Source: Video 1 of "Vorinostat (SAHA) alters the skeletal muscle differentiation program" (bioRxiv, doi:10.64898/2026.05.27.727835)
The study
The authors differentiate two muscle precursor lines, mouse C2C12 and rat L6 myoblasts, with or without 1 µM SAHA, and compare them by microscopy, protein blots, RNA sequencing and proteomics.

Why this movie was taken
It is the control culture, without SAHA, to be compared with a matching movie of SAHA-treated cells. C2C12 myoblasts were grown to confluence on soft gelatin hydrogel, then switched to low-serum differentiation medium, replaced daily; this is day 6 of differentiation. It is a single-panel, transmitted-light view of living cells, probably phase contrast (the paper's method for its live-culture stills; not stated for the movie). No fluorescent marker is described, so the blue, yellow and violet tints should not be read as labels. Whether the control received the drug solvent (DMSO) is not stated. The file has 51 frames, 720 by 512 pixels. No clock or scale bar is visible; frame interval, duration and magnification are not given.

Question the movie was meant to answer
At this stage, do control cells show any movement of their own, and if so, where in the field and in what pattern?

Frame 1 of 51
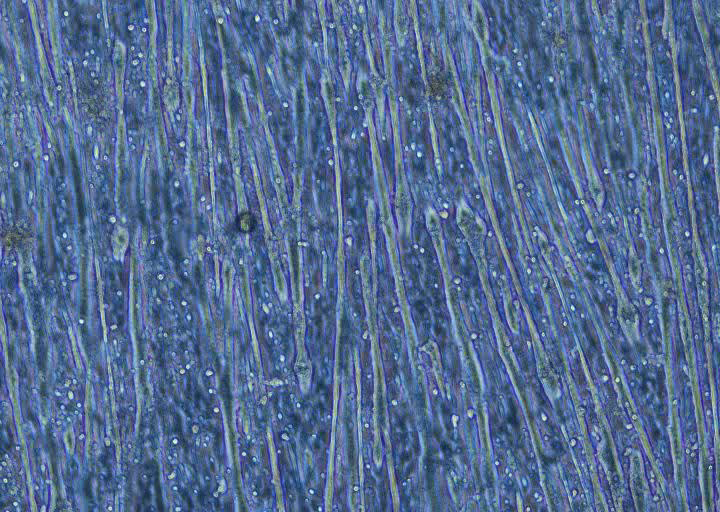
By day six in low serum, these C2C12 myoblasts have largely built a muscle sheet. Many have fused into myotubes, seen as long, smooth-sided cylinders running nearly parallel, some crossing most of the field and others ending in swollen or tapered tips. Thinner cells and out-of-focus texture between them are probably unfused myoblasts and deeper tubes. The small bright round bodies and granular clumps are probably detached or dying cells and debris, common in differentiating cultures. The shared alignment may come from the gel or from crowding at confluence; the frame cannot say which.

In other work, myoblasts leave the cell cycle, switch on myogenin, fuse, and assemble actin and myosin into sarcomeres. Depolarisation of the membrane then releases calcium from the sarcoplasmic reticulum, calcium binds troponin, and the tube shortens. Cultured myotubes can fire without nerves, and a soft gel lets them shorten without tearing loose.

The movie asks whether these untreated cells do so. Whole tubes twitching independently would point to separate pacemaking; synchronous motion could mean electrical coupling or simply neighbours being pulled through the shared gel. For now the sheet looks intact and well fused, but neither sarcomeres nor contraction can be judged from one still image.

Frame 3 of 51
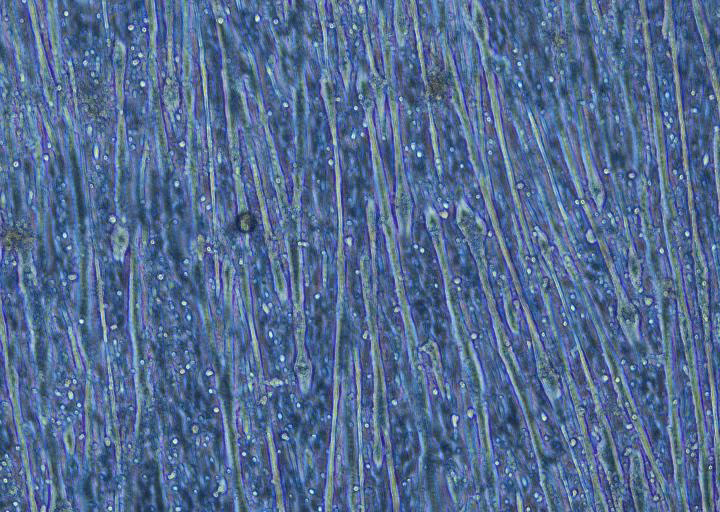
The myotubes stay at rest across these first three frames. Their swollen and tapered ends, including the club-shaped tip in the middle of the sheet, keep the same position and outline, and the small bodies between the tubes are not tugged along. A contracting tube would probably draw in its ends or drag its neighbours and the gel, so I see no sign of either active shortening or passive pulling here.

This fits tubes sitting between spontaneous firings, with calcium held in the sarcoplasmic reticulum and troponin–tropomyosin blocking myosin from actin. It fits equally well with tubes that cannot yet contract, because their sarcomeres or calcium release are immature, or with force too small to deform the cells visibly. With the frame interval unknown, three frames may cover only a fraction of a second, so this short quiet stretch cannot separate those explanations.

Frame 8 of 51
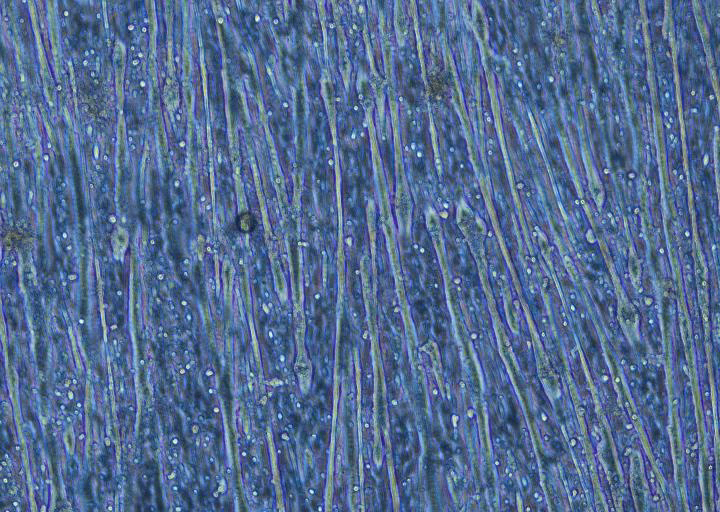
The myotubes remain quiet through frame 8. The paired blunt ends in the middle of the sheet, the tapered tip among the slanting tubes to their right and the small bodies lodged between tubes all hold their places, with no shortening or sideways tug that builds up or relaxes beyond frame-to-frame flicker.

The lack of passive movement adds a little: on a soft gel, a strong twitch nearby, even just outside the view, would probably have dragged some of these tubes. Either none fired in this stretch, or their pull was too weak to deform the gel visibly. Fusion and contractility are separate steps. In other work, C2C12 tubes can look long and mature while their sarcomeres and calcium-release machinery are still incomplete. These frames cannot tell that from a pause between firings, and with the frame interval unknown the pause could be very short.

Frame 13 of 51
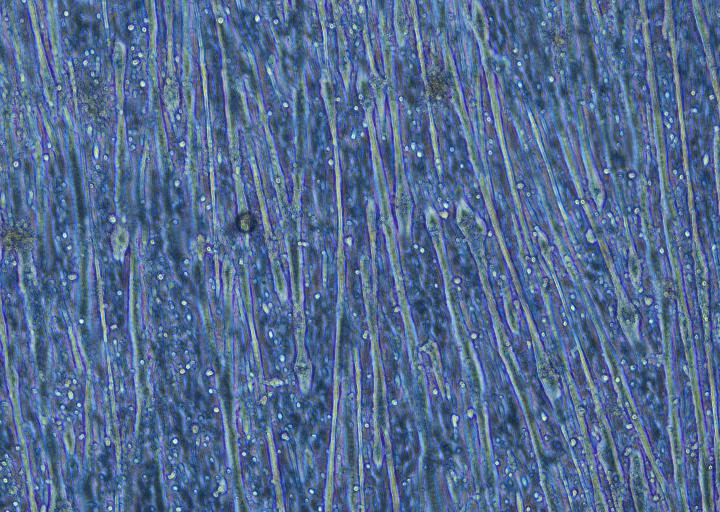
The myotubes still do not visibly contract through frame 13. In the slanting group beside the paired blunt ends, the tapered tip keeps its place against the small round bodies next to it, and the long tubes on either side keep their spacing. Any differences are no larger than frame-to-frame flicker, with no progressive shortening and recoil.

Nor do the tubes show a slow, sustained draw-in, which makes a gradually building contracture unlikely over this stretch, though not a brief twitch between recorded frames. Resting tension could still be present, since a tube pulling steadily against its attachments would look just as still. The absence of visible crawling or fusion says little, because in other work those take minutes to hours and this clip may last only seconds. Quiescence between firings and immature or weak contractile machinery both remain possible.

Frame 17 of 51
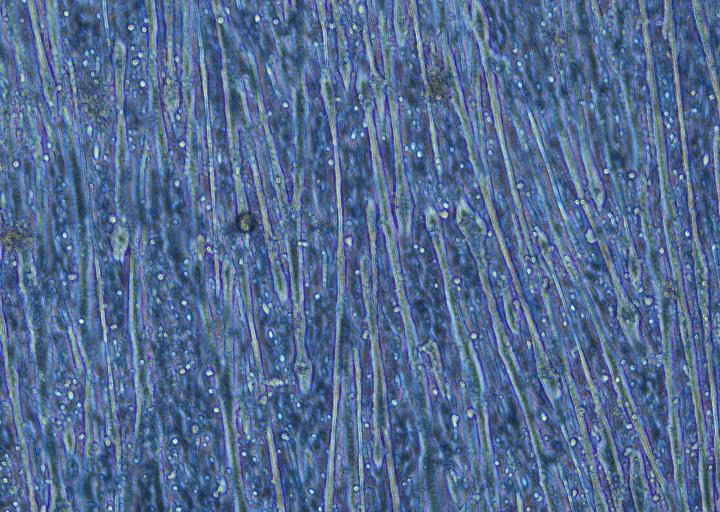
The myotubes still show no contraction through frame 17. In the slanting group, the rounded tube end keeps its distance from the pair of small bodies beside it, and the paired blunt ends neither draw in nor separate, so I see no tube shortening on its own or being pulled by a neighbour.

What this adds is mainly breadth. Dozens of tubes are in view, and if many were firing independently and often, at least one would probably have been caught shortening by now, a third of the way through the recording. Either firing is rare across the whole sheet or the tubes' contractions are too weak to see. Because the clip's duration is unknown, no firing rate can be put on this, and the stillness does not show whether the membranes are electrically silent: a tube could depolarise or release calcium without visible shortening if its sarcomeres were poorly assembled.

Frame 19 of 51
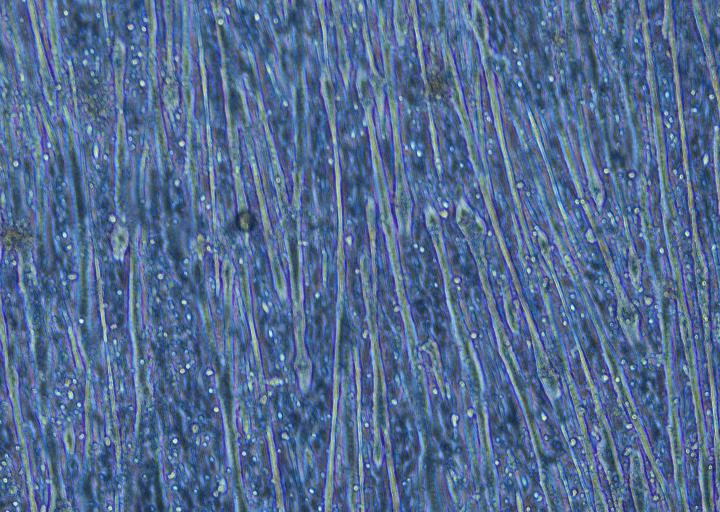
The quiet ends at frame 19 with a small twitch. Within one frame interval the central tubes, between the dark round body and the long straight tube, are drawn along their axis so that the club-shaped tip is pulled back toward its own shaft. The shift is only about a tenth of a tube's width at that tip and the dark round body, and roughly twice that where the tubes leave the view at the end away from the tip. It is about half as large at the paired blunt ends and almost nil in the slanting group, a gradient that a stage jolt would not give.

The granular detail softens at the same moment, most in the central tubes and toward that same end and least in the slanting group, so this is probably motion smear. It is not myofibrils reorganising, and debris is carried along with the tubes.

At least some contractile machinery therefore works, probably through a spontaneous depolarisation, calcium release and myosin pulling on actin. Because the pull grows toward the end out of view, the source probably lies near or beyond that edge and many visible tubes may only be towed.

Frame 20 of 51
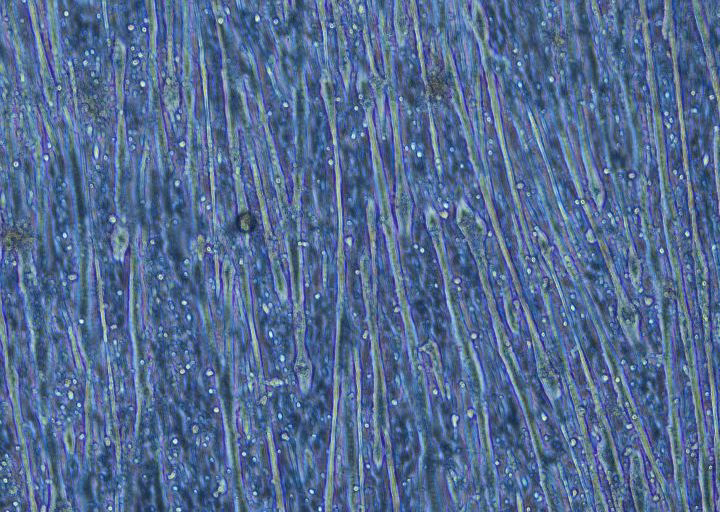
The central myotubes relax completely from frame 19 to frame 20. The club-shaped tip, the dark round body and the paired blunt ends slide back to the places they held before the pull, so this small twitch was over within two frame intervals, with no sustained contracture and no visible slippage.

Granular texture reappears in the tubes and debris clumps together, as expected once the tissue stops moving, since both were being carried. It should not be taken as calcium release or myofibril assembly. The grains are most likely organelles and other cytoplasmic contents; no regular cross-striation can be made out, though this view may not resolve sarcomeres even if they are present.

In other muscle such relaxation follows SERCA returning calcium to the sarcoplasmic reticulum; here the stretched gel and attachments probably help. The earlier stillness was therefore at least partly a pause between firings. Whether this weak pull came from a few tubes in view or a stronger contraction farther away cannot be told.

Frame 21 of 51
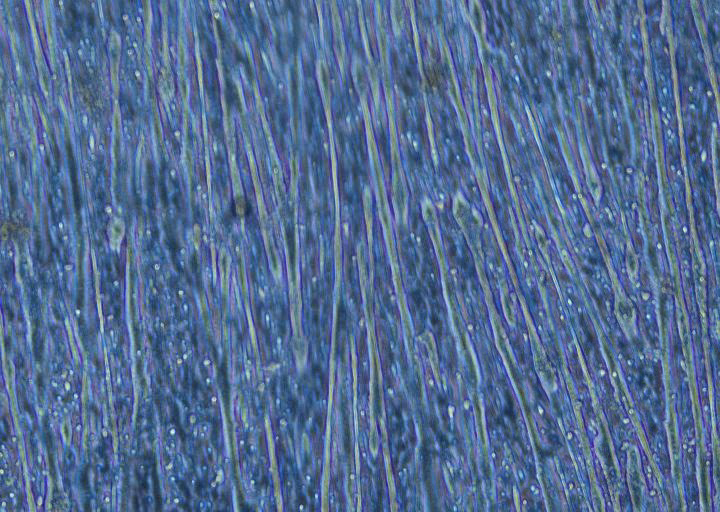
A second and far stronger twitch now pulls the sheet, beginning two frames after the first small one and reaching roughly ten times its size within one frame interval. The central tubes move furthest along their own axes, again with the club-shaped tip pulled back toward its shaft. That tip and the tapered tube end beside it travel by more than the width of a tube's shaft. The dark round body goes about four-fifths as far and the paired blunt ends a little over half. The slanting group's far tip is carried about a third as far. Such a gradient argues against a stage jolt, which would shift everything equally.

Over much of the central band the tissue travels almost as a block, so many tubes are probably towed toward a source near or beyond the edge of view. The club-ended and tapered tubes also move a little further than the tissue farther back along them, which suggests a slight shortening of their own.

The speed fits a spontaneous depolarisation, calcium release and myosin pulling on actin. Two pulls of the same region point to a shared source, but not which tubes fired. Blur along the tubes is probably motion smear; relaxation is not yet seen.

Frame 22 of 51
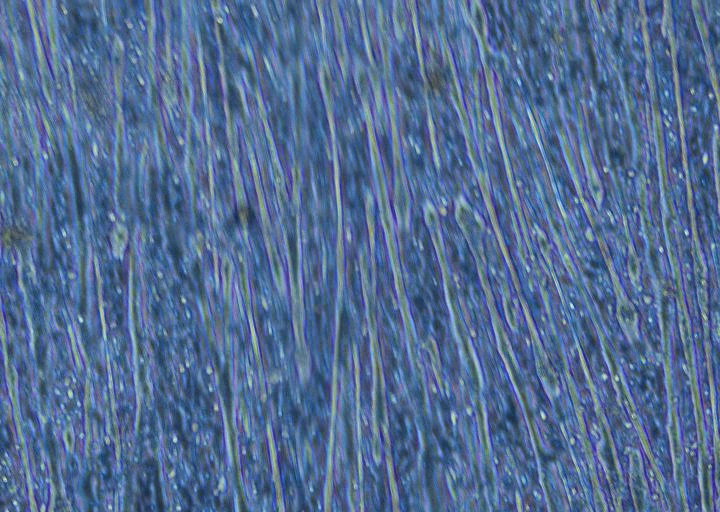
The contracted myotubes are now lengthening again, so the event is probably a twitch already into relaxation. The tapered tube end left of the long straight tube moves back outward along its axis and recovers almost two-thirds of its displacement. The dark round body recovers a similar share, so this part of the sheet recoils largely together. Debris and loose bodies travel with the tubes, and the slanting group, which was pulled less, returns by less.

Recovery is uneven along the central tubes. Where they leave the view at the end away from the club-shaped tip, they remain pulled by about two-thirds of their peak, while the tip end has largely gone back. The tissue between is therefore stretched lengthwise, as if the pull were still partly held at or beyond that edge.

The relaxation mechanism is known from other muscle: SERCA pumps return calcium to the sarcoplasmic reticulum (PMC12815910), troponin–tropomyosin blocks myosin again, and stretched elastic material, here probably including the gel, restores length. A second contraction during recovery could look similar. The round bodies are smeared along the direction of travel, so movement continued during exposure and full rest is not yet shown.

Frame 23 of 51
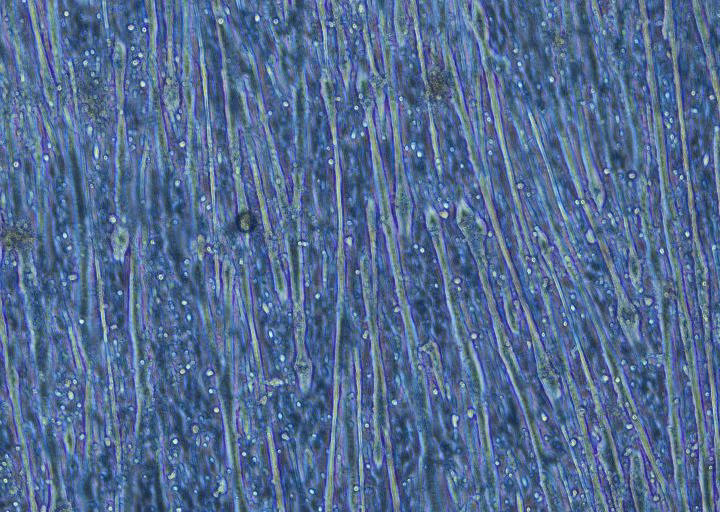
The myotubes keep lengthening and have almost finished relaxing. The tapered tube end left of the long straight tube moves further outward, and the dark round body follows by a slightly smaller amount, so this part of the sheet is again carried back largely together. The paired blunt ends shift less, and the slanting group's far tip and the clump at the opposite edge move back by less than half as much. Only a trace of displacement is left, in the club-ended tube and where the central tubes leave the view.

Shortening appeared within one frame interval, while recovery has spread over two. That fits a twitch, in which calcium release is fast but SERCA reuptake, cross-bridge detachment and elastic recoil take longer. That trace at the out-of-view end fits a source near or beyond that edge letting go last. The small bodies are now round instead of streaked, consistent with slowing. Later frames must show whether the tubes now hold this position. Which tubes fired remains unresolved.

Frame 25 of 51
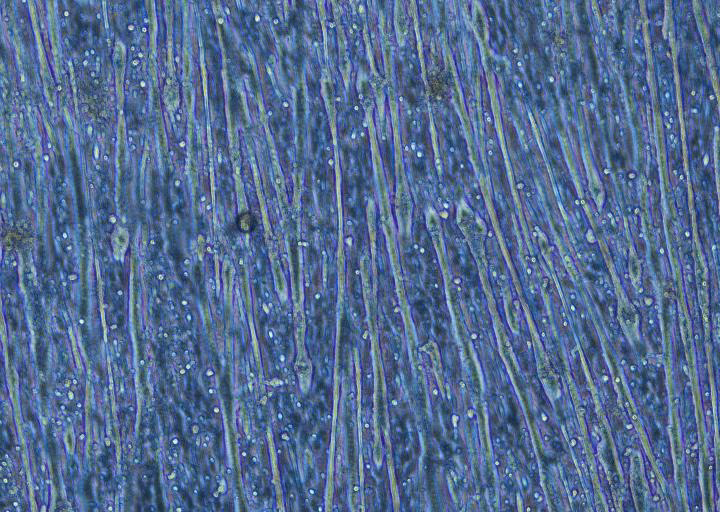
The myotubes have stopped lengthening and now hold still, so the relaxation seen at frames 22 and 23 appears complete. The tapered tube end left of the long straight tube, the club-ended tube and the dark round body keep their positions through frames 24 and 25, with no clear rebound or second draw-in. The stronger event therefore took only a few frames: abrupt shortening, recovery over about two intervals, then rest.

This settling strengthens the reading of a brief twitch over a sustained contracture. Nor did it fuse with the small twitch at frame 19, since the tubes lay at rest between them. Calcium has probably fallen low enough for troponin–tropomyosin to block myosin again, with the gel and tube attachments balancing any remaining resting tension. The two twitches began only two frames apart, and the present pause already outlasts that gap, so no steady rapid rhythm is under way. Whether they came from one source firing twice or two groups pulling through the same gel cannot be decided.

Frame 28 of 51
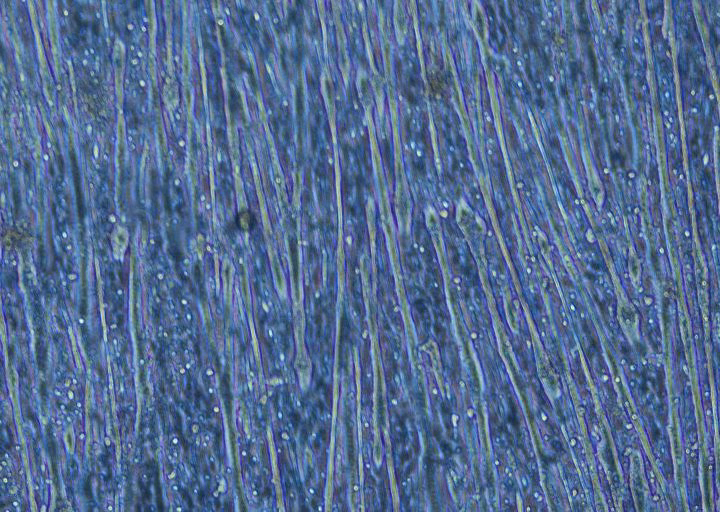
After resting through frames 26 and 27, the central myotubes twitch a third time at frame 28. The pull is small, about an eighth of the strong twitch at the dark round body, but nearly twice the first one at the club-shaped tip. It has the same direction and layout: strongest where the central tubes leave the view at the end away from the club tip, about half as large at the paired blunt ends as at the dark round body, and close to nothing in the slanting group. Fine grain softens most in the region that moves, so it reads as motion smear and not poor image quality.

The repeat favours one recurrent source, near or beyond that edge, over several independent tubes scattered through the sheet. Its membrane has probably recovered and depolarised again, releasing calcium from the sarcoplasmic reticulum.

The three twitches began two and then seven frames apart, so the firing does not look regular. The differing sizes may mean that fewer tubes joined in, that the source was less fully activated, or that the camera caught this twitch away from its peak.

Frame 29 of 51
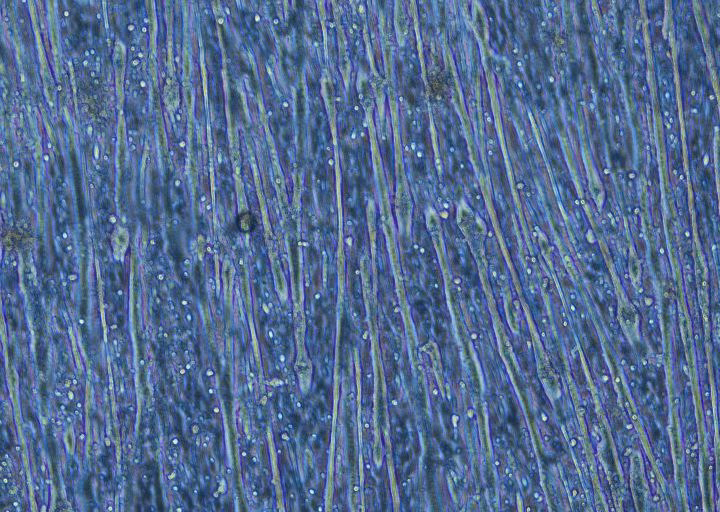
The central myotubes relax again from frame 28 to frame 29. The dark round body, the club-ended tube and the paired blunt ends slide back to their rest positions, and the slanting group, hardly displaced before, stays put. The third twitch has recovered within one frame interval, as the first did, while the strong twitch needed two; a larger stretch may simply take longer to recoil.

Granular cytoplasm becomes crisp in tubes, debris clumps and loose bodies together because the tissue has stopped moving; this is not calcium release or myofibril assembly. The grains, probably organelles, show no clear cross-striation. Reversible pulling is still the better evidence for working contractile machinery, since sarcomeres may simply be unresolved here.

Calcium is probably back in store and the membranes repolarised, while the gel and attachments hold the tubes where they lay before. Three twitches of unequal size and spacing suggest irregular firing, but three events are too few to be sure.

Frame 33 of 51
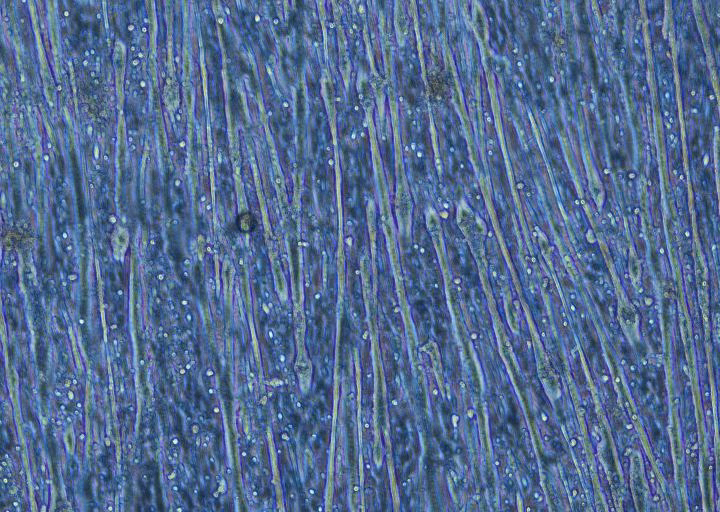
The myotubes stay relaxed through frame 33. The club-ended tube, the paired blunt ends and the dark round body keep their rest positions, and in the tissue further to the left the oval cell body and nearby debris clump hold their spacing. No tube shortens alone or is towed by a neighbour; what differs is no larger than flicker.

The third twitch began five frames ago, so the present pause already exceeds the two-frame gap between the first and second but not the seven-frame gap that followed. It therefore cannot show whether the source has fallen silent. The membranes are probably repolarised with calcium back in store, and the pause probably reflects how seldom they reach threshold, though electrical activity without visible shortening cannot be excluded.

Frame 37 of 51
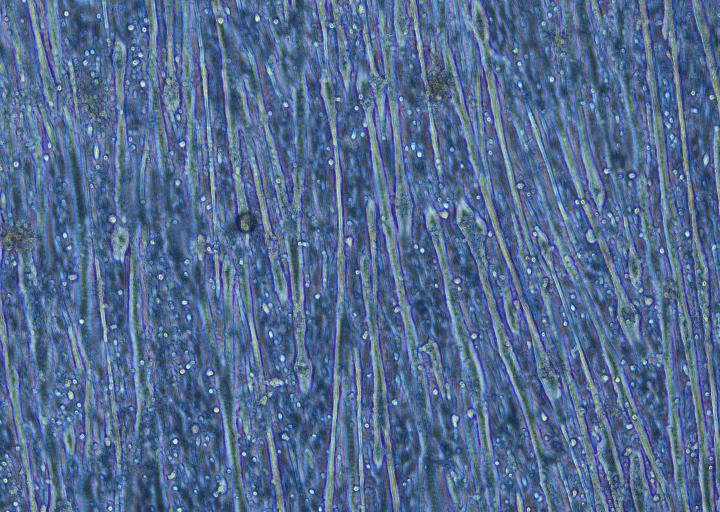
The myotubes stay relaxed through frame 37. The dark round body, the oval cell body among the tubes to its left and the debris clump at that edge keep their spacing, and the paired blunt ends and club-ended tube hold their rest positions. No tube shortens or is towed through the gel.

Nine frames have now passed since the third twitch began, longer than either earlier gap, without slow creep away from the settled positions. That suggests that resting tension and the elastic gel remain in balance, with no visible loss of attachment. The source is not firing at a fixed short interval; either it fires irregularly or its activity came as a brief cluster. The tubes are probably repolarised with calcium back in store, though silent electrical activity would not be visible here.

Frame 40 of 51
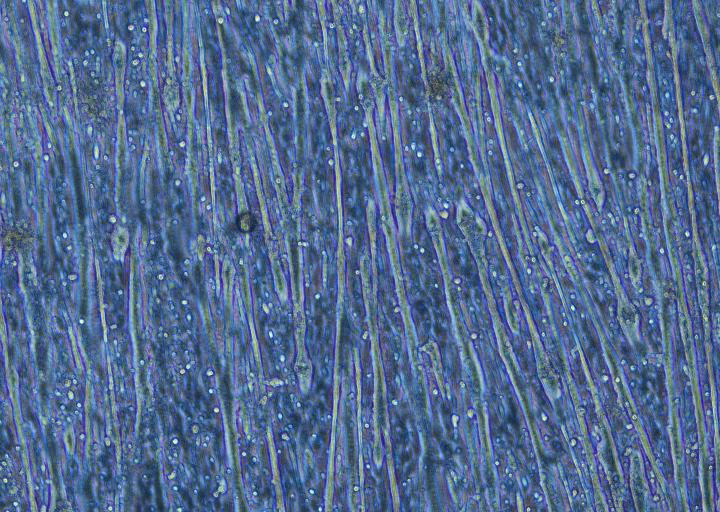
The myotubes stay relaxed through frame 40. The oval cell body, the dark round body and the debris clump at the sheet's edge keep their spacing, and the club-ended tube and paired blunt ends hold their rest positions, so no tube shortens or tows its neighbours through the gel.

Twelve frames have passed since the third twitch began, while the three twitches themselves fell within ten frames after a long initial quiet. That looks like a short cluster of firing bracketed by rest, though so few events could also be scattered by chance. What the movie does show is that these tubes can be pulled and released repeatedly yet spend most of the recording at rest. Probably the source's membrane seldom reaches threshold. The refractory period is unlikely to be what holds it back, since two twitches began only two frames apart.

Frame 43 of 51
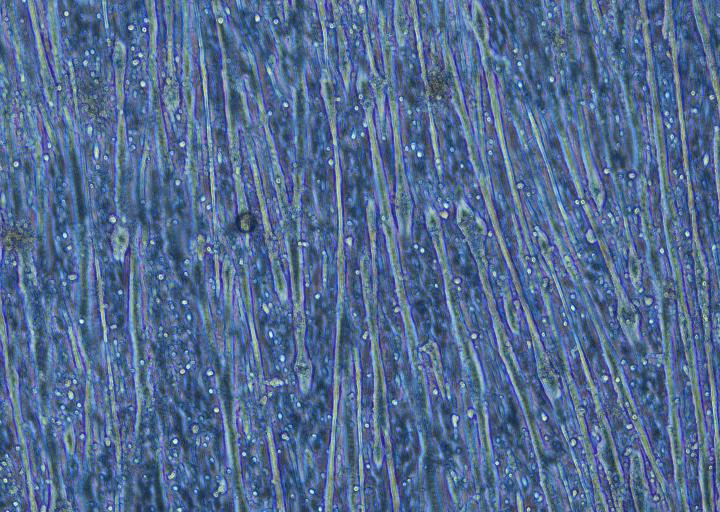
The myotubes stay relaxed through frame 43. The oval cell body keeps its distance from the small round bodies beside it, the dark round body and the debris clump at the sheet's edge hold their places, and the paired blunt ends and club-ended tube keep their rest positions. No tube shortens or is towed through the gel.

Fifteen frames have now passed since the third twitch began, about twice the longest gap between twitches but still shorter than the quiet at the start of the recording. Irregular firing or another cluster after a long rest would both fit. The tubes have probably had calcium back in store for most of this stretch, so what is missing is more likely a trigger than the ability to contract. As the control record, the movie so far shows three twitches of very different size, one strong and two small, against a mostly resting sheet.

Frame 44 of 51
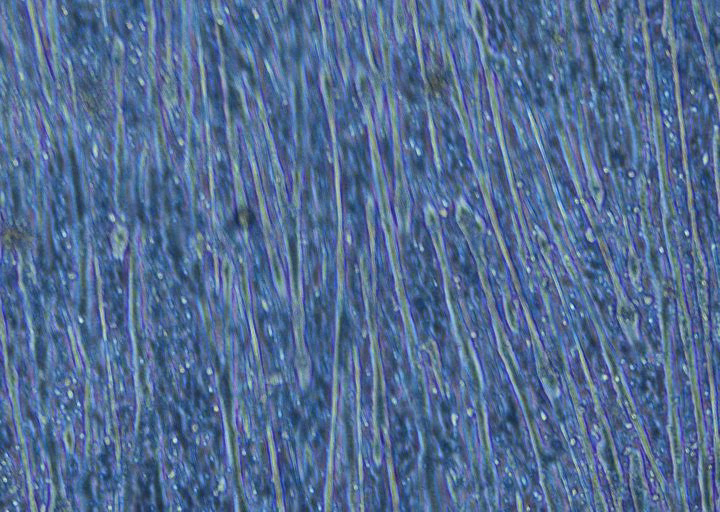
The myotubes are pulled a fourth time, again within one frame interval. The dark round body moves along the tube axis in the same direction as before, by about three-tenths of its travel in the strong twitch. The pull is largest where the central tubes leave the view at the end away from the club-shaped tip. It falls to a little over half the dark body's travel at the paired blunt ends and about a quarter at the slanting group's far tip. Loose bodies streak along the tubes in the left and central sheet but much less in the slanting group, so this is probably motion smear from a regional pull.

The repeated region and direction suggest that the same tube or connected group near or beyond that edge fired again, probably through depolarisation, calcium release and cross-bridge pulling. Earlier twitches therefore left the machinery working. Many tubes may be towed, so electrical coupling stays unresolved.

The twitches began two, seven and now sixteen frames apart, which argues against a regular rhythm over this recording. Their unequal sizes may reflect recruitment or merely when each was sampled. Relaxation is not yet visible.

